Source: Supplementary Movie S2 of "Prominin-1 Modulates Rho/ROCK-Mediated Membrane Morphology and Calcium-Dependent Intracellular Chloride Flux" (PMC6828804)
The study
The authors overexpress Prom1, a five-pass transmembrane protein, in cultured human retinal pigmented epithelium cells (hTERT-RPE1). They ask what it does to cell shape and which signalling molecules are involved, including the small GTPase Rho.

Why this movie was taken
It follows two proteins together in living cells, at high magnification in a small field. Cells were co-transfected with GFP-rGBD, a probe that marks the active form of Rho (green), and Prom1-mCherry, full-length Prom1 fused to a red fluorescent protein (red). Places with both signals should look yellow. The colour assignment follows from the tags; it is not labelled in the frames. Imaging was done 24 hours after transfection and is described as lasting 6 minutes; the interval between the 8 frames is not stated. There is one panel and no printed clock. The white bar in the first frame is probably the 1 µm scale bar given for the matching figure.

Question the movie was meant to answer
Where are active Rho and Prom1 relative to each other over time, and does the shape of the membrane change at any of those places?

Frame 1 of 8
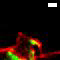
This is the edge of a retinal pigmented epithelium cell, where a lipid membrane lies over a thin actin-myosin cortex and surface shape depends on the balance between the two. Prom1 is a cholesterol-binding, five-pass protein known from other cells to concentrate in microvilli and other protrusions; here Prom1-mCherry is overexpressed and traces the cell border. Rho switches on when exchange factors load it with GTP. It can then drive myosin contraction through ROCK and actin assembly through formins, so it can either pull membrane in or support a protrusion. GFP-rGBD binds GTP-loaded Rho, so its local enrichment reports where Rho is active. The movie asks whether those places coincide with Prom1 and with changes in shape.

The border already carries a protrusion, roughly 2 to 3 µm across if the bar is 1 µm. Prom1 is faint along one side of it and strong along an arched ridge on the other. Active Rho is patchy: it overlaps Prom1 at the crest of the arch, slightly to its inner side, and again in a strand below, while a third patch beside the protrusion's base lies mostly beneath the Prom1-rich border. Overlap at this resolution shows proximity, not binding, and one frame cannot say whether the protrusion is growing or retracting.

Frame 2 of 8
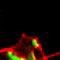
The protrusion is being remodelled, narrowing at its top while its base on the arch side spreads outward. The faint Prom1 corner at its summit shifts about 0.4 µm toward the arch and drops slightly, and the arch's outer flank becomes a slope. The neighbouring cell border beside the Rho-rich base barely moves, so drift of the whole cell does not explain this.

Active Rho stays with the arch but gathers from a curved band into a thicker, more compact patch, overlapping Prom1 on its outer side and extending past it inward. If the frames are evenly spaced, about 50 s separates them. Rho can cycle on and off within that time, so exchange factors are probably renewing the zone; a folding or tilting membrane could also bunch the probe. Contraction there might draw the summit across, but the flank that moves inward carries little active Rho, so pulling from elsewhere or relaxing actin support remains possible. The larger basal Rho patch persists beneath the Prom1 border.

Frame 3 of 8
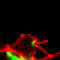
The cell has put out a thin, Prom1-rich process from the outer flank of the arch, beside the spot where active Rho had gathered one frame earlier. It is at least 1 µm long and reaches about 0.8 µm beyond the previous border, with its end cut off by compression, so a retraction fibre left by the inward-moving flank would not fully explain it. Formin-driven actin growth could build it within 50 s. However, overexpressed Prom1 can draw cell membrane into long protrusions even when actin is inhibited (PMC11405016), and an existing process swinging into focus remains possible.

Active Rho does not extend along the process. At the arch its signal falls by more than half, leaving a crescent inside the root that has lost most of its outer overlap with Prom1, and the strand below has also dimmed. Rho is probably being switched off there. The total arch signal had stayed level over the two preceding frames, so outgrowth coincides with a fall in Rho activity rather than following a brief pulse; one event cannot show cause.

The narrowing seen in frame 2 did not continue: the summit broadens again and its Prom1 corner moves back, which weakens sustained contraction as the explanation. The basal Rho patch persists without a comparable process.

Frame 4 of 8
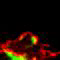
The thin process on the arch's flank has dimmed and sunk toward the base rather than disappeared. Its Prom1-rich outer end lies as far from the arch as before but about 0.4 µm closer to the base, and a fainter strand still joins it to the arch. The sloping strand that tied the arch to the basal border has broken up, so the process may have slid down with its supporting membrane or partly left focus; retraction is not needed to explain it.

Active Rho has recovered at the arch to roughly four fifths of its level before the dip, filling out from a crescent into a compact patch that again overlaps Prom1 on its outer side. Activity there therefore fluctuates. A second, weaker Rho spot has appeared about 1.4 µm away on the opposite flank, where none was detectable before, and it too overlaps Prom1. Exchange factors are probably loading Rho at a new site, although membrane shifting within the rounding summit could have brought the probe together.

The summit rounds into a dome, and a low Prom1 shoulder bulges outward near the persistent basal Rho patch. That change is slight, but the border there is no longer quite static.

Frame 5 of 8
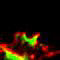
The cell has folded the dome into two peaks with a notch between them, and active Rho now lines that notch. The dome's middle has sunk roughly 0.5 µm, while the arch side has drawn out into a short, oblique tip. The compact arch patch and the weak spot on the opposite flank are now joined by a continuous band carrying about four times the earlier arch signal. This is far more than the earlier flicker and probably reflects Rho newly activated along the membrane. Prom1 signal over the same region rises only about 15%, so infolding that stacks membrane and probe is unlikely to account for most of it.

Prom1 is patchy along the notch floor but marks both peaks, overlapping active Rho most strongly along the arch-side tip. ROCK-driven contraction could pull the floor inward, which revives the contraction idea weakened in frame 3. Rho spread and infolding appear within the same interval, so their order is unresolved.

Outside the arch the Prom1-rich piece persists, about 0.4 µm lower. The low shoulder has partly drawn back, and the basal Rho patch has advanced at least 0.4 µm along the border beneath it, its signal up by roughly a third, without making a process.

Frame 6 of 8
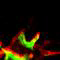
The cell has deepened and widened the notch, turning the two-peaked dome into a U with active Rho along nearly all of it. The floor sinks roughly another 0.4 µm while the basal border holds still. The Rho zone enlarges by nearly a third, mainly by filling the opposite side of the U rather than thickening at the floor. Rho activity thus outlasts the initial fold and precedes this further deepening. In other adherent cells, myosin II recruitment peaks about 40 s after Rho (PMC13646499), so contraction through ROCK fits the interval, although a tilting fold could look similar.

The arch-side tip has become a slender arm, with Prom1 and active Rho overlapping along most of it and Prom1 dominating at its end. That bright end has hardly advanced, so much of the apparent lengthening comes from the sinking root. A very dim Prom1 streak lies more than 1 µm beyond the U, so an extension too faint or out of focus may already exist. The opposite peak sharpens, with Prom1 reaching beyond Rho.

Outside the arch, the Prom1 piece is no longer bright. A dimmer streak lies about 0.6 µm farther out, perhaps the same membrane displaced, and the border below is a straighter strand. The basal Rho patch persists.

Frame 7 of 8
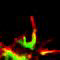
The cell has extended the arch-side arm into a long, thin process rooted in the zone of active Rho. Prom1 now reaches at least 1.8 µm beyond the arm's previous bright end, where compression cuts it off. GFP-rGBD dominates the root, overlaps Prom1 in the middle and falls close to background distally. Formins acting downstream of Rho at the root could drive this growth within about 50 s, and Prom1 itself may favour the strongly curved membrane. The floor of the U did not retreat, so a withdrawing root has not simply drawn the process out. However, a dim Prom1 streak already lay along its distal course in frame 6, so an existing fibre may have come into focus.

The arm has also swung upright as the opposite peak shortened and moved inward, narrowing the U from about 1.1 to 0.8 µm. Its floor has stopped sinking although the total Rho signal is unchanged, so contraction may now draw the sides together, or the fold may be tilting.

On the Prom1 border strand outside the arch, active Rho flares along about 1.3 µm, brightest at the inner end and overlapping Prom1 throughout; frame 6 showed only a trace. The strand barely changes shape. The basal patch persists without a comparable process, so Rho activity alone does not predict outgrowth.

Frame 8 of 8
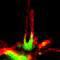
The cell now carries two thin Prom1-rich processes, one from each side of a shared base of active Rho. The opposite peak, blunt a frame ago, has gained a faint process at least 1.9 µm long, and a fainter streak continues roughly along its line to the edge of view, so its end is not established. The arch-side one is dimmer but visible about 0.8 µm farther out; compression hid its end in frame 7, so this is not a measured advance. GFP-rGBD fills the base and tapers into both roots, where it overlaps Prom1, but is not clearly detectable beyond. Actin assembly, membrane bending by Prom1 or refocusing of existing fibres could each contribute.

The U has tightened to a V as the arch-side arm moved inward and its floor held level, while total Rho in the fold fell by roughly a fifth. This favours sides drawn together by contraction, although tilting could look similar.

Outside the arch, the Rho flare on the border strand has faded to a small spot. A short oblique Prom1 segment is now bright about 1 µm farther out, along a faint streak already present in frame 7, with active Rho at its middle. The strand may have lifted, or the streak may have brightened in place. The basal patch still makes no process, so active Rho accompanies outgrowth at several sites but is not sufficient; testing its necessity requires inhibiting Rho.

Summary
At the cell edge, Prom1-rich membrane lies over an actomyosin cortex that Rho can contract through ROCK or build through formins. Times assume even spacing, about 50 s per frame.

At 0 min the cell already carried a protrusion, with active Rho overlapping Prom1 on an arch at one side and a second patch at the base. Over the first 2.6 min arch Rho gathered, fell by more than half and recovered. A thin Prom1 process at least 1 µm long appeared as it fell (1.7 min), then dimmed and sank. By 2.6 min a weak Rho spot had appeared on the opposite flank.

At about 3.4 min Rho spread into a band joining the two sites, about fourfold stronger, as the dome folded; by 4.3 min the fold had deepened into a U. From 5.1 to 6 min the U narrowed to a V. Its arch-side arm became a process reaching over 2 µm beyond the Rho-rich root, and the other arm gained a fainter one at least 1.9 µm long. Contraction at the fold is a plausible model. The processes could come from actin assembly, membrane bending by Prom1 or refocused fibres; neither myosin nor actin was imaged.

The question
The movie answers this partly. Active Rho and Prom1 overlap only in places, which shift over time: the arch crest (frames 1, 2 and 4), the fold's tip and arm (5, 6), the process roots (7, 8), the basal border, and a border strand where Rho flared in frame 7. Roughly half of the fold's active-Rho area also carries clear Prom1 signal. Prom1 continues alone along the thin processes, and Rho dominates the fold's floor.

Membrane shape does change at overlap sites, most clearly in frames 5 to 8, where two processes rise from overlapping roots. A raised Prom1 segment outside the arch in frame 8 also contains overlap, though a faint streak lay there earlier. The relation is incomplete, because the basal site overlaps without making a process. Proximity does not show binding, and cause, necessity and the contribution of Prom1 overexpression remain untested.

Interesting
1. GFP-rGBD stops near the roots while Prom1 continues outward. Rho may be inactivated distally, or the probe may be undetectable in so little cytoplasm. The pattern is fairly clear in frames 7 and 8; its cause is not. Compare free cytosolic GFP and a membrane-anchored Rho FRET sensor in the same processes.

2. The basal patch more than doubles its Rho signal in view, and its overlap with Prom1 rises from under 40% to about two thirds of its area, yet it makes no process. Local effectors may differ, with Rho feeding contraction rather than outgrowth. The rise is clear, although some patch lies outside the view; the explanation is a guess. Image formins and phosphorylated myosin at both sites, and activate Rho locally with light.

3. Two processes arise from one Rho-rich fold, whereas the earlier process, beside a shrinking Rho crescent, dimmed and sank within one interval. A larger, sustained Rho zone might stabilise processes. Actin may not be essential: Prom1 overexpression gives long protrusions despite actin inhibitors, but not after cholesterol depletion (PMC11405016). In a companion movie of this study, probably of Prom1-expressing cells, branched fibres remain behind as a cell moves away, yet here the fold floor held still while processes lengthened. Confidence is low: the sample is tiny, and tilting or refocusing could contribute. Use faster three-dimensional imaging with an actin marker, comparing ROCK inhibition, formin knockdown and cholesterol depletion.

